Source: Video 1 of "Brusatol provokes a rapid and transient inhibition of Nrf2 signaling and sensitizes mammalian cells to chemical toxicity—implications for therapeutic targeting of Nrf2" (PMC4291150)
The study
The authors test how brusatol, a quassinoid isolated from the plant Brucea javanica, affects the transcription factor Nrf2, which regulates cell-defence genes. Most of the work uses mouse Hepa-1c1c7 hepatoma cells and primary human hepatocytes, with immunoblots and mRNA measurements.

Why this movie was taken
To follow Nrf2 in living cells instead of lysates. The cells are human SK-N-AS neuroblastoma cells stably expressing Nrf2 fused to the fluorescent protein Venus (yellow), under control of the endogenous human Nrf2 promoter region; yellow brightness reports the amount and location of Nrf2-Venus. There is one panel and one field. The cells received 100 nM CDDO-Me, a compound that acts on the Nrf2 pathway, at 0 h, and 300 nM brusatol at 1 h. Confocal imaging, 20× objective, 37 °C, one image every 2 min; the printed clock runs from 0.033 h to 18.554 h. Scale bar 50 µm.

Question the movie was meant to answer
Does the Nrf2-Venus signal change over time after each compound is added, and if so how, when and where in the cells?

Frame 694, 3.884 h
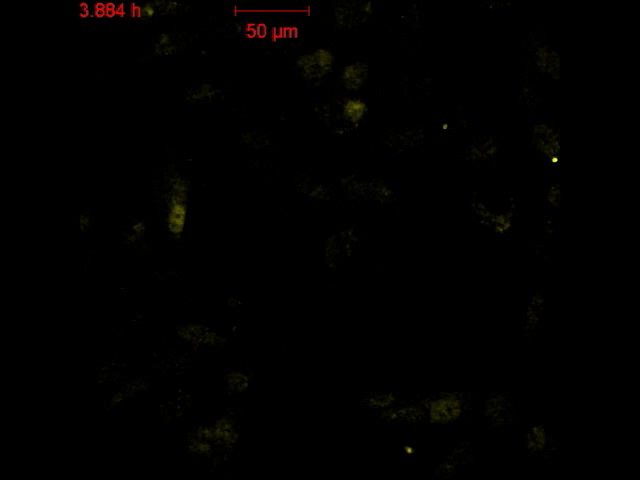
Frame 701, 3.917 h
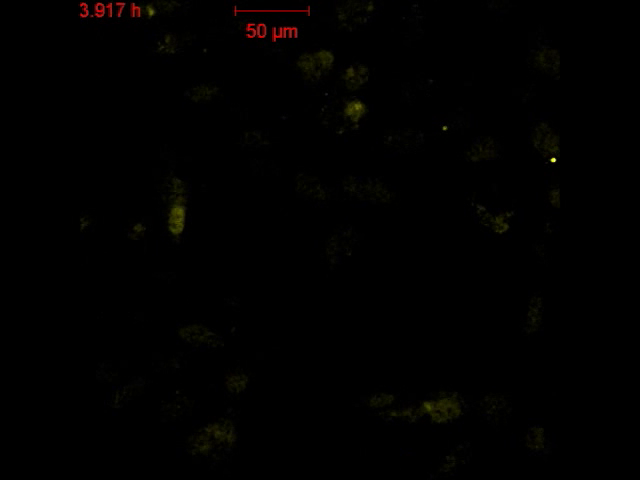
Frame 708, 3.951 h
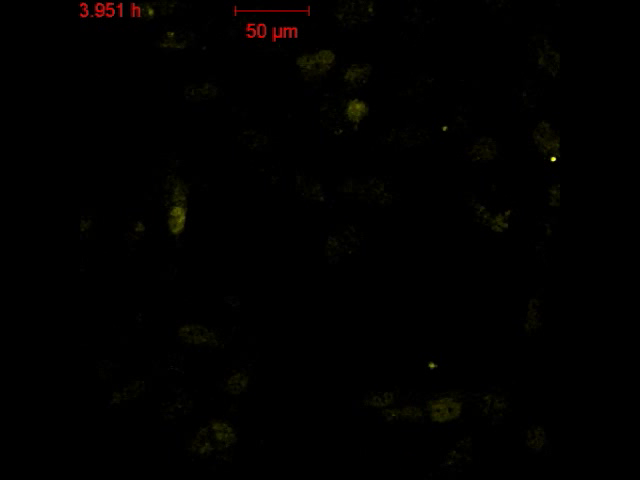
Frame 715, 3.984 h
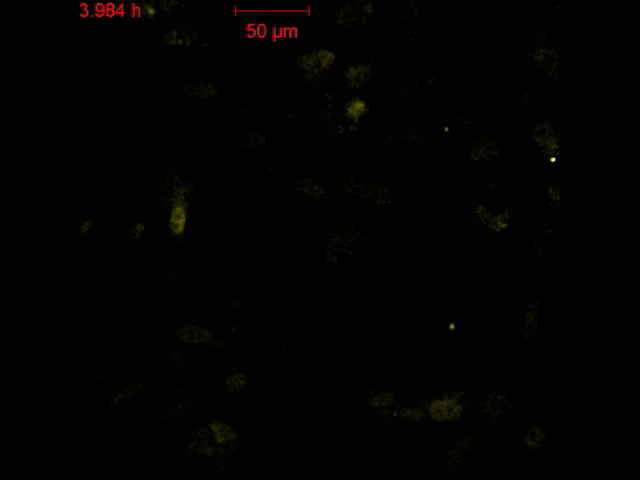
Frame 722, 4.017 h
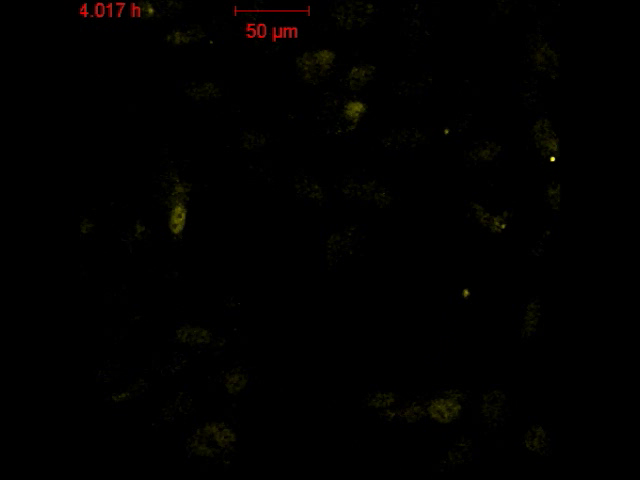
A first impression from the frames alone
Recovery takes many hours although Nrf2 turns over in under an hour, so the slow climb may be a live readout of returning synthesis capacity. Seen: the low point is at about 3.2-3.4 h, a gradual rise follows, and the level settles by about 11-12 h at roughly four-fifths of the CDDO-Me peak, with no obvious overshoot. Inference: a pool with a half-time near 25-30 min should follow its supply closely, so turnover alone cannot make recovery this slow. Something upstream must change slowly: translation, brusatol loss, reporter mRNA, or loss of CDDO-Me protection. The late level lies above the starting level, so the cells do not simply return to rest. The background does not explain the slow return or that set point.

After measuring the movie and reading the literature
Nrf2 returns slowly after brusatol despite fast turnover
After brusatol removes a short-lived stress-response protein from cells, the protein takes about seven more hours to climb back in almost every nucleus followed, far longer than its measured 24-minute fall, so either its production returns slowly or the protein becomes much longer-lived.

What cannot be tested comes first: there is one field, no control movie, and no measurement of translation, reporter mRNA, drug level or protein half-life during recovery. The cause of the slow return is therefore inferred.

The slow return itself is real. Nuclear Nrf2-Venus peaks at 1.15 h, falls with a half-time of 24 min (29 tracks), bottoms at 3.25-3.35 h, is half recovered at 7.3 h and settles near 12 h at 80-83% of the peak in the population. By count, 28 of 29 tracks fell below half of peak, 23 of 23 recovered beyond twice their low point, 21 of 23 were still below half of their 12 h level at 5 h, and 23 of 24 ended above their start. Four of 24 were at or above their peak at 12 h, so the sub-peak set point is not universal. All 27 cleanly linked nuclei rise with a half-time of at least 1 h, so the population curve is not a mixture of sudden recoveries. Under CDDO-Me nuclei brightened about tenfold faster (31 tracks), so the reporter is not the limit. Debris does not share the dip, though it drifts. Clipped black level exaggerates depth, not timing.

The inference is partly supported. If turnover stays as measured in the fall, an abrupt return of supply fails and a slowly lifting block fits. But that assumption matters: an early step to low supply plus a protein half-life near 6 h fits equally well. I prefer slowly returning supply because Nrf2 is known to be short-lived, not because the curve demands it. Keeping synthesis at its CDDO-Me minimum and changing degradation alone does fail, so production very probably fell.

What lifts the block is unknown. Drug loss with a half-life of 1.2-1.4 h would do, but a plain exponential return fits slightly better. With one reporter, general translation cannot be told from Nrf2-specific repression; 'synthesis capacity' goes beyond the movie, and the paper's blots of four other proteins argue against it.

The paper already shows the 12 h return by blot (Fig. 1B) and calls the movie response transient; it links this to rising Nrf2 mRNA. It does not quantify the movie or note the turnover mismatch. Brusatol as a global synthesis inhibitor is in print (cited; primary paper unopened). By-product: the '3 h' and '5 h' stills of Fig. 3C look swapped.

Overall: well-measured slow recovery, largely known; a modest kinetic argument; mechanism open.

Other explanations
1. Stabilised protein with a low, stepwise-restored supply. Fits equally (rms 0.024, half-life about 6 h). Against only by plausibility and the known short half-life. About 0.15. A cycloheximide or translation-block chase at 8 h would decide.
2. Raised degradation that relaxes, synthesis untouched. With the minimum synthesis shown by the CDDO-Me rise kept, fits fail (rms 0.087-0.104; 0.14-0.18 over 1.35-3 h against 0.03-0.04 for a synthesis block). A free fit (0.04-0.05) works only by cutting synthesis to 0.18-0.20 and lengthening the resting half-life, i.e. it turns into rival 1. About 0.05.
3. Nrf2-selective translational repression lifting slowly (the paper's suggestion). For: cyclin A, HIF-1a, p53, survivin steady in Hepa cells. Limit: those proteins are a weak test (inference). Compatible with slow supply return; the movie has one reporter and cannot separate it from general translation. About 0.3.
4. Reporter mRNA lost and rebuilt. In Hepa cells Nrf2 mRNA rises to about 250% by 4-8 h, not falls; untested for the reporter. The paper instead holds that rising mRNA drives recovery; if so it is a contributor to slow supply return. Loss as limiting step about 0.05.
5. CDDO-Me wearing off: lowers the plateau, cannot itself make a rise slow. About 0.05.
6. Venus maturation: the rapid CDDO-Me rise (31 tracks) rejects it for an hours-long climb.
7. Focus, gain, display, bleaching: dip not shared by debris; bleaching cannot cause a rise.
8. Asynchronous sudden recovery: 27/27 tracks rise slowly; rejected for those.

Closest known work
Nearest opened: PMC4291150 (source): same slow return by blot over 12 h in another cell type, and the same movie. Left as new: numbers for 23-33 single nuclei, the roughly tenfold rise comparison, and the turnover argument.
Vartanian 2016, Mol Cell Proteomics (NOT opened; full text not found; known from the reference lists of opened PMC6554866, a check, and PMC9496058): brusatol as global protein-synthesis inhibitor; nearest on mechanism; whether it followed recovery is unknown to me.
PMC6554866 (opened, passages): review; specificity unresolved, direct synthesis inhibition among the reports; no recovery kinetics seen.
PMC9496058 (opened, passages): leukaemia; cites both mechanisms; no recovery kinetics seen.
PMC4964373 (opened, passages): A549, dose-dependent loss; no recovery course seen.
PMC12926353 (opened, passages): cisplatin with brusatol; no brusatol half-life seen.
PMC545601 (abstract only): GFP fusions fading under synthesis block identify short-lived proteins; same principle for decay only.
Ren 2011 (not opened): transient effect in A549 according to the source.

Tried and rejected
Rejected: focus/gain as cause of the dip, clipping as cause of timing, saturation, asynchronous steps, fast step return at fixed turnover, degradation with undiminished synthesis. Not rejected although tried: step return with stabilised protein (rms 0.024); drug loss against exponential return (0.025 v 0.019). Withdrawn: my earlier wording that supply MUST return slowly, because it assumed constant turnover. Not found: a brusatol half-life in cells; Vartanian full text (a guessed id, a check, was an unrelated paper). First time scale guess was wrong; replaced by a fit to the printed clock (max error 0.023 h).

